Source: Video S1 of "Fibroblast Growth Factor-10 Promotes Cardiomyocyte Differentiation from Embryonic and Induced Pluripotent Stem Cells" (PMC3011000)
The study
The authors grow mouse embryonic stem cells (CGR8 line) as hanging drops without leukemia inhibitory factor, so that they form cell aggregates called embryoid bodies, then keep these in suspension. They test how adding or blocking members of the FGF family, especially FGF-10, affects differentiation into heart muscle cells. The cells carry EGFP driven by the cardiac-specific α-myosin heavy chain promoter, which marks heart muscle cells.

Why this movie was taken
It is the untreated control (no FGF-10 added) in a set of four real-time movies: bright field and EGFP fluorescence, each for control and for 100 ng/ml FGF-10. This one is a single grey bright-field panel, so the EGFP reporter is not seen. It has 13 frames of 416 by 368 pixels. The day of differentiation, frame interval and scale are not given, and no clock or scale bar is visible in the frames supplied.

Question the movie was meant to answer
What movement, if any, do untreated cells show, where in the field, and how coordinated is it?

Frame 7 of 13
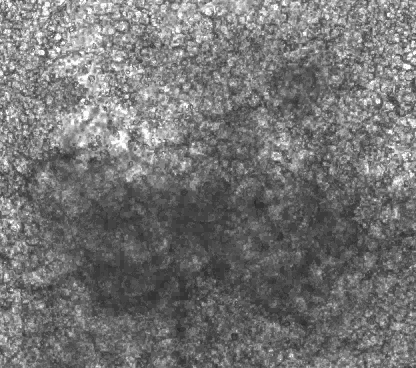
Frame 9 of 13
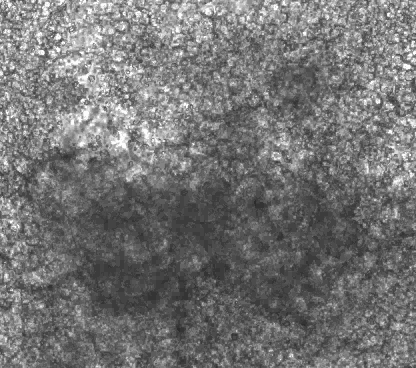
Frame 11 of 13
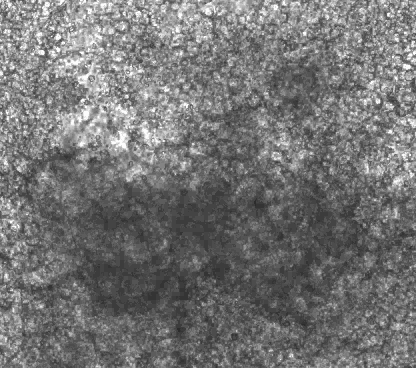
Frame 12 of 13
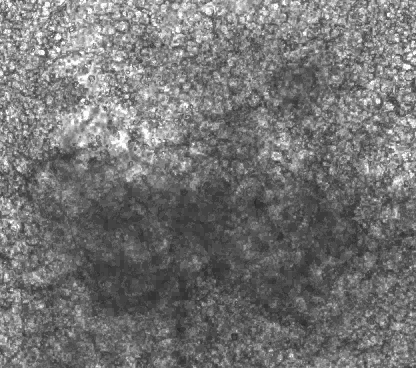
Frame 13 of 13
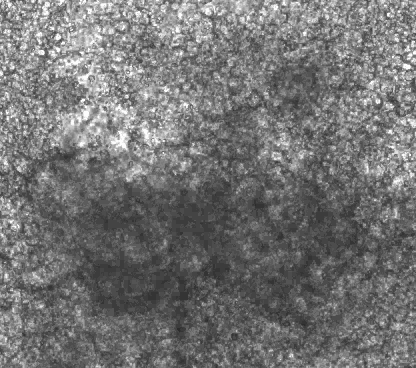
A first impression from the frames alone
Untreated tissue makes one local pull-and-recoil event while the dense core stays still. The earlier notes measured a coherent shift of about 0.3 to 0.7 pixels in frame 12, strongest at the field edge and fading with depth, which had recovered to within about 0.1 pixel in frame 13. It is too small to see by eye in the contact sheets, so it rests on those measurements. It is known from other work that a contracting cardiomyocyte group drags passive neighbours, which then recoil. Inference: a small working group lies at or just outside the field edge, so untreated cells may form a contractile focus without the thick core taking part. The cells are not identified, and a one-frame event could also come from the video codec's motion compensation or an outside pull.

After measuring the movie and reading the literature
Untreated stem-cell tissue twitches weakly in separate spots
In a 13-frame control movie of untreated mouse stem-cell tissue, a patch at the top edge is tugged by about half a pixel for one frame and springs back, while a second patch on the right edge changes from one frame earlier; weak local beating is the likeliest cause but was not tested.

What cannot be tested comes first. There is no second beat, no EGFP or calcium signal in this field, no uncompressed file and no contraction blocker. The movement is seen; its cause is inferred.

This untreated tissue is almost motionless for ten frames. In frame 12, 1 of 13, the sheet of rounded cells at the top edge, beyond the small dense patch, moves out of the field by up to about 0.6 pixel. Earlier frames never exceed about 0.1 pixel. The shift fades with depth and is back within 0.1 pixel in frame 13. A separate shift search agrees and finds none in the core. The method under-reads 0.1 pixel, so "still core" means less than about that.

The codec worry can be set aside: the block signature fits a codec without motion vectors (codec inferred), the shift ignores its grid, and whole-frame drift is at most 0.02 pixel.

The first reader's "one event" is incomplete. With each frame left out of its own null, 0 of frames 1-10 has a changed patch. Frames 11 and 12 show one at the right edge, and frame 12 the far stronger one at the top. A spot above the core in frame 13 is doubtful, because that whole frame differs. Flow at the right edge and at the spot is not cleanly inward.

The likeliest cause is a small heart-cell group at or outside the top edge dragging its neighbours. An outside pull is not excluded. In the control fluorescence movie the left EGFP cluster beats twice for about the same short time. The right cluster is at rest at both peaks and rises one frame after the first only. That rise may be passive, and both this cluster and a control area drift upward at the end. In FGF-10 bright field the same test marks the whole field in each of two beats, against 7% in S1 frame 12. With one field per condition and imaging mode, this is no test of FGF-10.

The paper passages read state only that treated cells beat more synchronously, citing these videos. The seven figures opened show no motion; Figures 5 and S3 are gene expression by caption. Beating foci in mouse embryoid bodies are already known and their motion has been tracked. What is left as new is the numbers and places for one field: real, but ordinary. The labels of Videos S3 and S4 are swapped.

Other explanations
1. Codec motion compensation: under 3%. Every aligned 2x2 block has at most 2 grey levels, while about half of blocks offset in one direction have more; 27 levels in steps of 8. This is the signature of a Microsoft Video 1 type codec (inferred), which has no motion vectors. Frame-12 shift is equal at all column phases of the 4-px grid, -0.281 to -0.284. Row phase varies smoothly, -0.281 to -0.257, as the depth gradient predicts.
2. Stage drift or vibration: about 3%. Whole-frame shift at most 0.02 px, core shift zero.
3. Focus or light change: unlikely for the top shift (mean grey 116.10 in frame 12 against 116.09 in frame 11); quite possible for the frame-13 spot.
4. Outside pull (neighbouring body, fluid, touched dish): about 14%. Explains top and perhaps right edge together; not excluded.
5. Non-cardiac movement (blebbing, debris): about 5% for the top; more for the other two spots.
6. The core contracts too, masked by low contrast: cannot be excluded below about 0.1 px.

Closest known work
Nearest: PMC5347996 (passages opened). Mouse ES embryoid bodies form beating foci, clusters or islands of cardiomyocytes in adherent layers. Same: local contractile groups in mouse EB tissue. Differs: scored by eye as beating or not; no displacement of neighbouring tissue in the passages read; other ES line.
PMC3011000 (source, passages opened): same movies; synchrony stated, control movement not located or measured.
PMC8633008 (passages opened): marker tracking on video of beating areas in mouse EBs. Same: movement in pixels. Differs: toxicant study; sites out of step not found in passages read.
PMC5059139 (passages opened): asynchronous calcium oscillations in the mouse cardiac crescent before beating. Differs: calcium, embryo, before contraction.
PMC10339090: list entry only, not opened.
LEFT AS NEW: only the sub-pixel numbers and positions for this one control field.

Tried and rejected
- Codec cause and whole-frame drift: rejected.
- Slow relaxation in frames 1-11: top strip creeps by about 0.06 px, below the floor; not claimed.
- Matching S1 to the s006 field: best template score 0.38, with 0.34-0.37 for other flips and rotations; no match claimed.
- Optic flow on the two fluorescence movies gave absurd values; frame differences used instead. Sub-pixel registration of s006 clusters failed with a script error and was not repeated.
- Central spot in frame 13: fell from 10.5 to 4.3 once the field-wide change was divided out; downgraded.
- Right cluster of s006 as an independent beater: only 1 rise, after 1 of 2 left beats, with later drift and a control area also raised in frame 21; not claimed as proof.
- A claim that frame-12 movement reaches the core: z-scores above 6 in 31 of 64 tiles in frame 12 but also 38 of 64 in frame 13 and 4 in frame 11, so tile z-scores were not used to judge extent.

